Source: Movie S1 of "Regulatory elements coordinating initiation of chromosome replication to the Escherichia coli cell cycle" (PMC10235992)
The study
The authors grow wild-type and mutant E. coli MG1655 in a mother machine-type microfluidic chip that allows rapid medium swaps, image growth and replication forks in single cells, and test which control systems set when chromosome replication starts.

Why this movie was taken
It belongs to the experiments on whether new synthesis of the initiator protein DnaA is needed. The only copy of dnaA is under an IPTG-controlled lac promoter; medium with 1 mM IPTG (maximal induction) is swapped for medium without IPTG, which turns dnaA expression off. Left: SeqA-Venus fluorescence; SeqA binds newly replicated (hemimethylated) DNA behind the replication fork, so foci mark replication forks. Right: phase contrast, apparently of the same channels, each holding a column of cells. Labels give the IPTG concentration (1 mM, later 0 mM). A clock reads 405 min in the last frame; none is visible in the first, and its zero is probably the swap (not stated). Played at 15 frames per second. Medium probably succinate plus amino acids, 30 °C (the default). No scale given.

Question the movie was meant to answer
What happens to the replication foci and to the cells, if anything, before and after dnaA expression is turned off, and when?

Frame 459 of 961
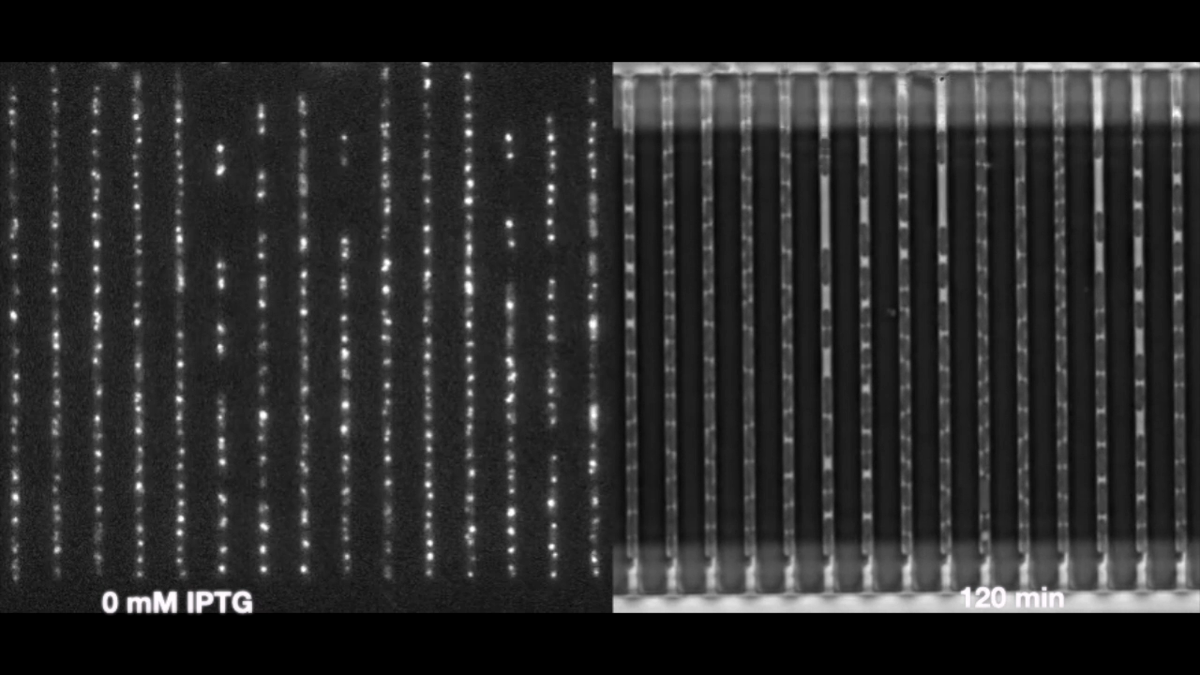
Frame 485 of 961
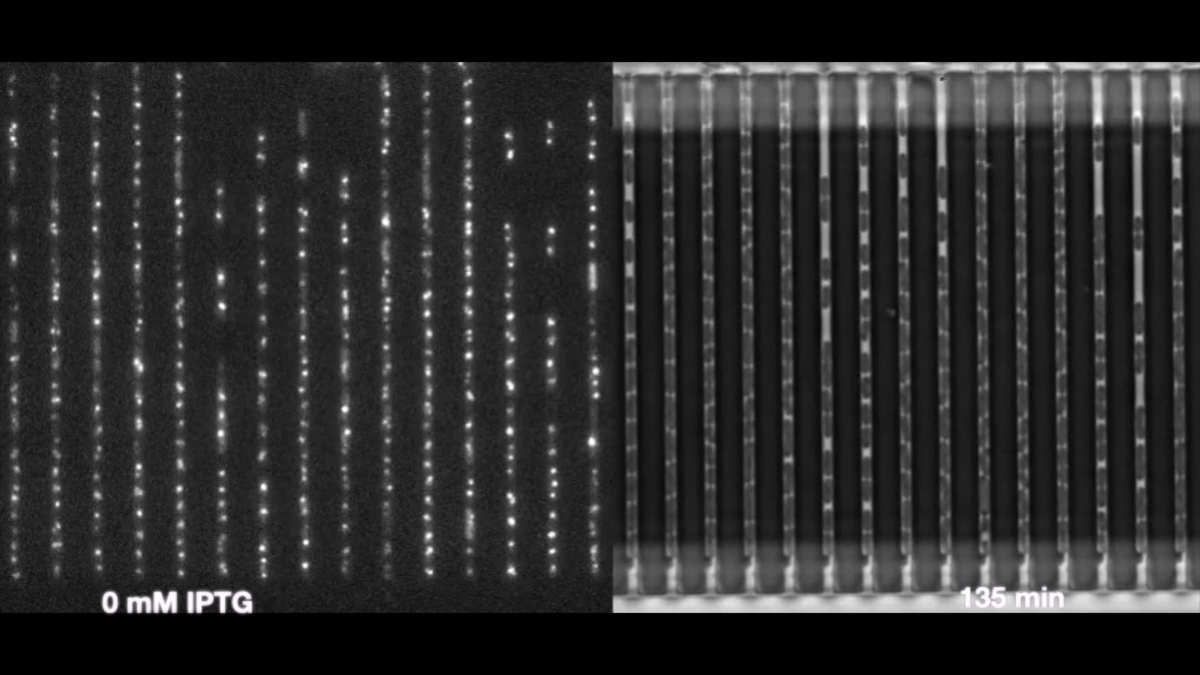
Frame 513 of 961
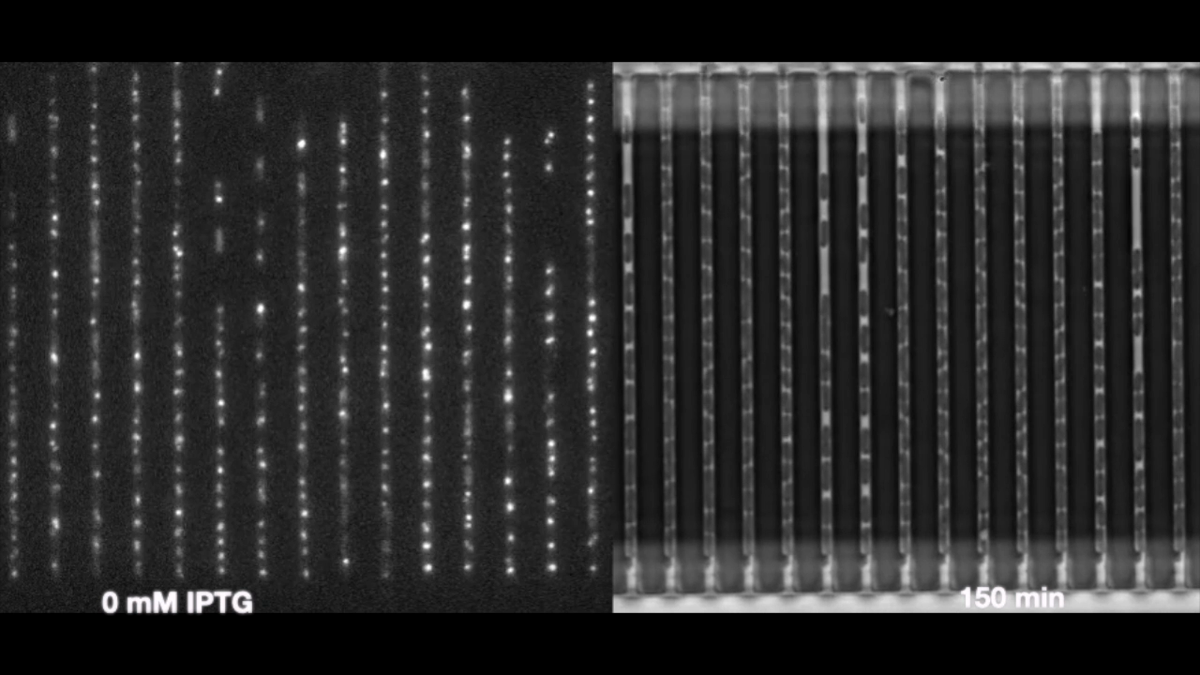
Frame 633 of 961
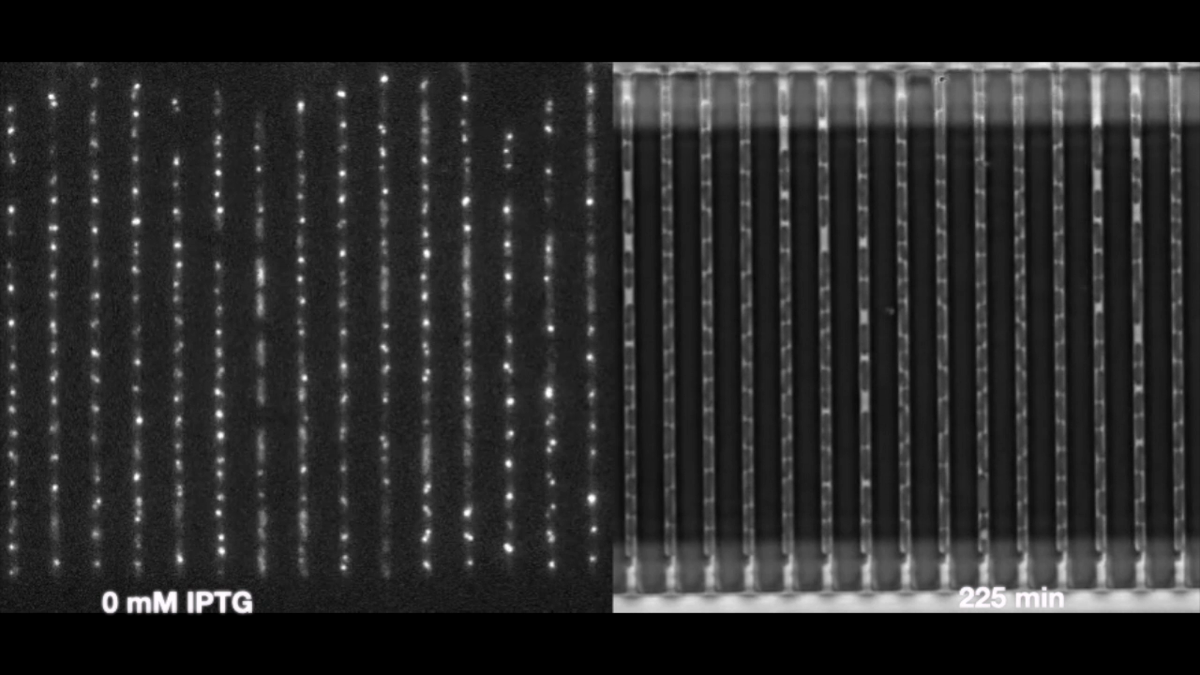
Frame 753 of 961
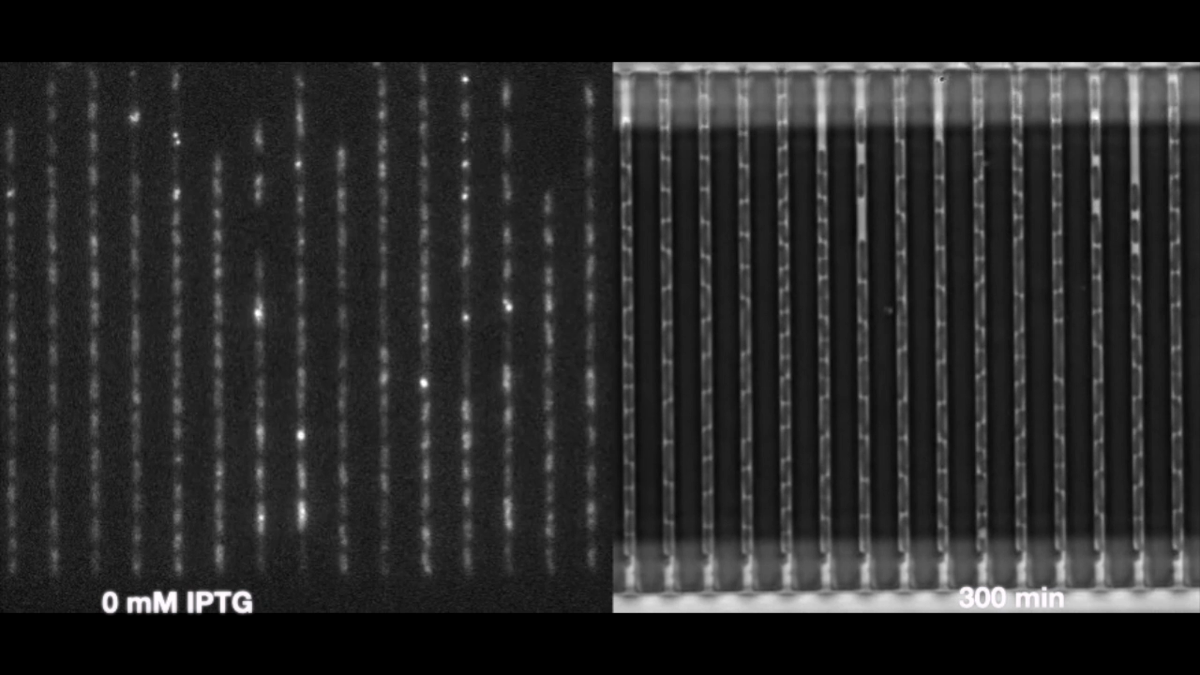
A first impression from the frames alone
Foci plateau, then collapse, instead of declining in step with dilution. Seen: foci fall from about two per cell to about 1.2 by 150 min, hold near 1.2-1.4 until about 225 min while growth continues at about 52 min per doubling, then vanish from most cells within about 30-60 min. Pure dilution setting initiation in proportion to DnaA predicts a steady decline. Inference: initiation may be buffered against DnaA amount over a wide range (ATP/ADP switching, release from titration sites, or residual expression) and fail only below a threshold. Focus merging could flatten the plateau artificially.

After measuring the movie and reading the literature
Replication slows gradually, then stops, without new DnaA
When bacteria stop making the replication starter protein DnaA, their replication spots thin out slowly for nearly four hours and then bright spots largely disappear in all 14 channels measured; the paper already reports this slow change followed by arrest.

E. coli needs DnaA to start chromosome replication. Here dnaA is switched off from a high level while SeqA-Venus foci report forks. The reader saw foci per cell fall, hold near 1.2 from 150 to 225 min, then collapse.

The tests that came out against this come first. A plateau distinct from the preceding decline is not established: the difference in slope has a confidence interval spanning zero at three of four detection thresholds, and the brightest foci decline faster, not slower. The later slope is negative in 13 or 14 of 14 columns. A flat stretch is not excluded, because at the lowest threshold a flat segment fits nearly as well as a sloping one. No control movie exists, and DnaA and origins were not measured.

The reader's counts themselves reproduce: about 2.0 foci per cell before the swap and 1.2-1.25 at 150-195 min. The collapse is firm. Bright foci at 285-330 min are below half their 150-225 min level in 14 of 14 columns, 13 of 14 at a lower threshold; at the lowest, which includes diffuse blobs, 6 of 14. Half-loss falls between 229 and 296 min, within 7.5-30 min in 12 of 14 columns. Bright and diffuse columns share frames, so it is not focus or bleaching.

The slow phase is harder to quantify. Bright foci were already declining before the swap, and only the lowest threshold shows a clear change at it. Injected spots are undercounted when crowded, so the true early decline is probably steeper.

With those limits, a simple origin-balance model gives initiation size varying as [DnaA] to the power -0.16 to -0.26 across assumed replication times, while strict inverse dependence fits poorly. Under strict inverse dependence foci would vanish within about one replication period, so the reader's 'steady decline' is not that model's prediction. The time at which initiation stops depends on the model.

The paper already reports this. Fig. 4F fits an exponent of 0.2 and Fig. 4E shows initiation size rising smoothly; the text says regular initiation fails within a generation after 160 min and cites Movie S1 for arrest. SI Fig. S3 has the lower-IPTG starts the reader proposed and mRNA near 0.002. Fig. 6 raises the exponent to 0.4 by deleting DARS1, DARS2 and datA. The nearest outside paper opened, PMC12626423, shows two rounds after shutdown from native level.

What remains unplotted is the column-by-column timing and a late, threshold-dependent return of sparse foci. Whether a sharp DnaA threshold causes the collapse is untested.

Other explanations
(1) True plateau, constant initiation size 150-225 min: ~12%. For: at >20 only -8% per 50 min (CI -15 to -1); a flat segment fits almost as well. Against: negative slope in 13 of 14 columns; Fig. 4A,E show initiation size still rising then.
(2) Focus merging or detection shaping the curve: ~70% as a contributor, ~5% as the whole. For: injected spots saturate when dense; the share of foci >60 among those >30 rises from ~0.4 to ~0.6 by 165 min. This flattens the early decline more than the plateau. Against: it cannot make the collapse.
(3) Defocus, bleaching or scaling causing the collapse: <3%. Columns differ within one frame. Bleaching does affect slow trends at high thresholds.
(4) Residual dnaA expression sustaining the slow phase: ~10%. Against: dnaA mRNA ~0.002 by 20 min in flask cultures (SI Fig. S3A); DnaA protein in the chip is untested.
(5) Initiation needing freshly made DnaA: <2%. Bright foci remain in all 14 columns' 150-225 min averages (2.6-3.9 per 100 px).

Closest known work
PMC10235992 (source, opened): same experiment and conclusion; plots initiation size rather than focus counts.
PMC12626423 (opened in passages): nearest outside work; CRISPR shutdown of dnaA from its native level, oriC numbers still rise 4-fold in 90 min (about two rounds); extrusion model. Same: initiation continues without DnaA synthesis. Differs: population measurement, native start, no focus collapse.
PMC9640692 (opened in passages): titration-plus-switch model, no depletion movie.
PMC13674477 (opened in passages): at low DnaA, initiation volume is lower than its titration model predicts.
PMC7818497 (opened in passages): stopping protein synthesis stops initiation, with a few extra initiations.
PMC4457925 (abstract only): extra ATP-DnaA does not advance initiation.
Left as new: only the per-channel collapse timing and the late sparse foci.

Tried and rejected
Low-threshold counts after 250 min: not used for collapse, they include nucleoid blobs (p90 amplitude ~80 to 36).
Claim that decline matches 0.2 quantitatively: narrowed after the pre-swap control and spot-injection test.
Claim that the plateau is ruled out: narrowed to 'not distinguished' after piecewise fits.
Fixed-exponent rows in a check print an unused parameter; a check reruns with C fixed.
Bleaching, focus and splice checks gave no artefact explaining the collapse. Ranked searches found no published focus-count collapse curve.
Not possible here: DnaA measurement, origin counting, a no-swap control movie.

